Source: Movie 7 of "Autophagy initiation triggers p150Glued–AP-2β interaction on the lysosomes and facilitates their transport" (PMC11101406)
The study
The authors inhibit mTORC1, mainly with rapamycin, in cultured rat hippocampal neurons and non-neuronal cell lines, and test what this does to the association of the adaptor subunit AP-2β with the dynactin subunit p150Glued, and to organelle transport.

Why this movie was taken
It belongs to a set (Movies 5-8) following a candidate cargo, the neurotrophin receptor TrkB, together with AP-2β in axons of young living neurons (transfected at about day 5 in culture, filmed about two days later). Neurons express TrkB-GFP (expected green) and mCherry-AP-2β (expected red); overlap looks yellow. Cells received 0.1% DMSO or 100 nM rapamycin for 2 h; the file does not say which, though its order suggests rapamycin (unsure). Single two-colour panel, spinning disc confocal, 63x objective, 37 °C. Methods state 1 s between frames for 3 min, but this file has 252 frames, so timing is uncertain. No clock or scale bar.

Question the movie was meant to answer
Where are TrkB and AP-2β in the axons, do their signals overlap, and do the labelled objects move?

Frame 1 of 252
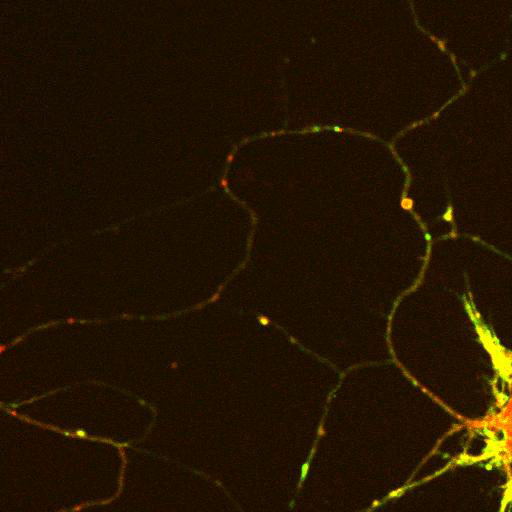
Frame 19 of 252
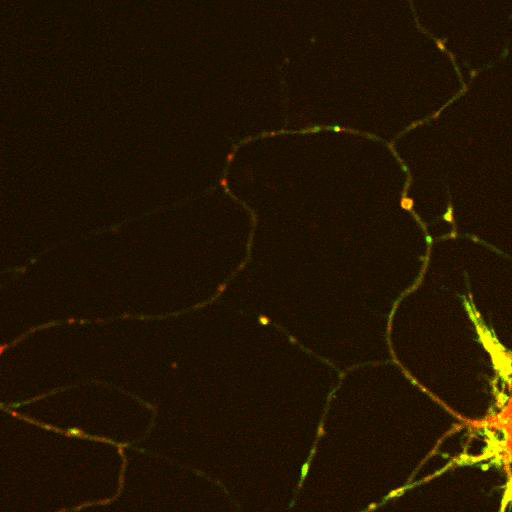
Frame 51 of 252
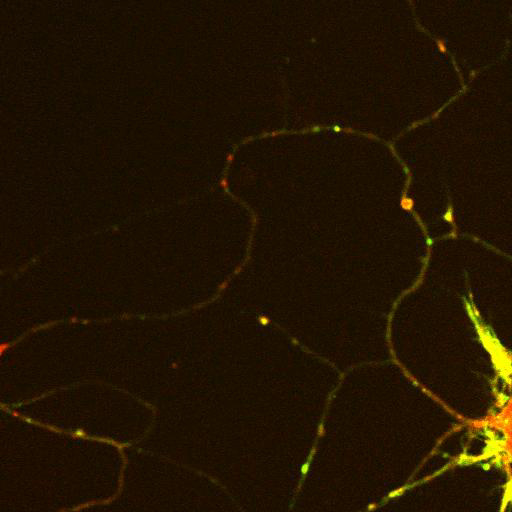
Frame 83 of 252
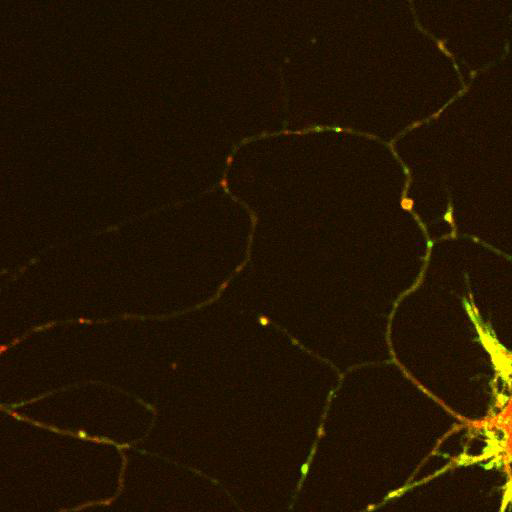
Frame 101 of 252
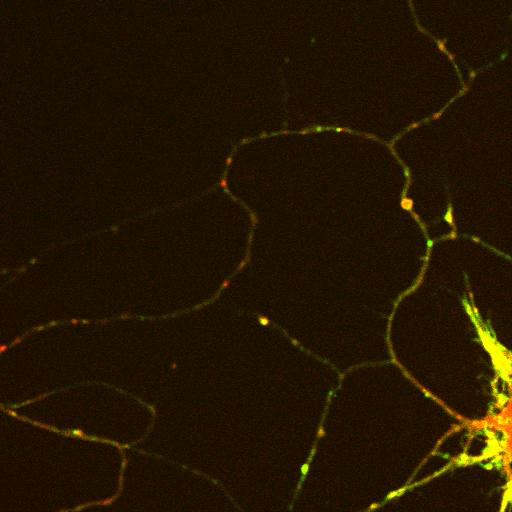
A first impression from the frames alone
A persistent axonal body carries AP-2β and TrkB on a rim around a dimmer centre and never moves. Seen: the body keeps a rim bearing both proteins, with AP-2β relatively strong, around a dimmer centre from start to end, while neighbouring spots shift. Known: AP-2 usually marks small plasma-membrane clathrin pits, and autophagosomes or large late endosomes can appear ring-shaped. Inference: it could be a stalled amphisome or vacuole with AP-2β recruited to its membrane, or an axonal swelling whose core holds an unlabelled organelle. AP-2β on a long-lived large ring is not explained by the simple picture of small motile carriers. Overexpression could also produce it.

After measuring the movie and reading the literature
Stationary axon bulge; its AP-2 ring is unproven
In one rapamycin-treated nerve cell, a round bulge about 2.6 µm wide sits still on the axon and holds both labelled proteins; TrkB is dimmer in its middle, but overexposed red prevents a sound test of whether AP-2 also forms a ring.

What could not be tested comes first. There is no z-stack, volume marker, organelle marker or unclipped red channel, so neither the nature of this body nor an AP-2β rim can be settled. Everything below concerns one body in one cell. None of three other cells viewed shows a convincing equivalent, and only one of those has the same labels.

The object is real and stationary. It lies in line with the axon, which joins it above and below, and its centre shifts by less than half a pixel over 252 frames. It is about 11 pixels, roughly 2.6 µm, wide. I infer an axonal swelling from its size and its continuity with the axon.

TrkB is dimmer in the middle in 252 of 252 frames, averaging 81% of the rim in a channel that is little clipped. Simulated compression of a solid object gives 98-109%, so this dip is probably real. AP-2β also dips in every frame, to 93%. That speaks against a perfectly uniform red body. It cannot be read as a rim either: red hits the ceiling in every frame, colour is stored at half resolution, and in simulation solid and dimpled red become hard to tell apart after clipping. Clipping could also hide a deeper true dip. The separate AP-2β panel in Fig. S1F looks filled, but the neighbouring TrkB panel scarcely shows the dip seen in the movie, so that panel is a weak test.

A rough optical model narrows the biology. An empty organelle of this size, labelled only at its membrane, should show a centre at 18-55% of the rim. The observed TrkB value fits a filled swelling with a core of 0.3-0.45 µm radius lacking label, or one with strong surface signal. A core excluding both proteins, such as an unlabelled organelle, is as good as surface enrichment; the first reader listed that option, and it survives. A large AP-2β-coated vacuole is less likely but not excluded.

One TrkB spot approaches from the side away from the soma and reaches the body near frame 150. Its later fate cannot be resolved, and one event says nothing about blocked transport.

Fig. S1F identifies the movie as rapamycin and shows the body without comment; the authors' straightened segment appears to omit it. With one body, a rapamycin effect is untestable. The nearest opened paper already describes mostly synaptic stationary AP-2 in axons, and swellings with stalled autophagosomes when AP-2 is lost. What remains new is one anecdotal TrkB dip.

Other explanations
1) Amphisome, late endosome or vacuole with AP-2β on its own membrane, ~12%, including a small one inside a swelling. For: both channels dip, stationary, rapamycin. Against: an empty 2.6 µm organelle should show a far deeper hole (0.18-0.55 modelled), though a filled lumen was not modelled; no LC3, Rab7 or LAMP marker. 2) Ring mainly from display and compression, ~10%. For red: clipping and half-resolution chroma. Against: simulated clipped solid red over dimpled green gave 0.98-1.01, not 0.93; other settings reached 0.96. The simulation is not decisive, because a truly dimpled clipped red also gave 0.95-1.02. For green: simulated solids gave 0.98-1.09, so compression does not explain 0.81. 3) Debris or a bleb of an unhealthy axon, ~8%. Axon on both sides argues against it but does not exclude it. Overexpression or rapamycin as a cause of the swelling: untested.

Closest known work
Nearest opened paper: PMC5385568 (passages). Same: AP-2 and TrkB in axons; >80% of stationary axonal AP-2 puncta at synapses; a movie legend says large AP-2 puncta are often immobile (in the dendrite movie); TrkB on large and small puncta; stalled autophagosomes with axonal swellings after AP-2 loss. Differs: AP-2μ rather than AP-2β; swellings in knockout neurons; no ring in the passages read. Left as new: one anecdotal bulge with a TrkB dip, and nothing established about AP-2β. PMC11101406 (source, opened). Abstracts only: PMC9406316 (axonal varicosities occur in normal brain), PMC6884526 (TrkB amphisomes at boutons).

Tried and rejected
First crops missed or clipped the body and were discarded. The automated ring search failed its positive control: it did not return the body itself in the main movie, and its hits elsewhere were labels, soma or growth-cone texture, so it counts for nothing; absence elsewhere rests on viewing. The first JPEG model used too hollow a green signal and was replaced, but the replacement cannot tell solid from dimpled red once clipped. The first Fig. S1F AP-2β crop missed the body. Search for AP-2 on enlarged endosomes found no match. Withdrawn from my first draft: 'not an AP-2 ring', 'modest' surface enrichment, a carrier that 'stays' at the edge, and '0 of 5' as independent repeats.

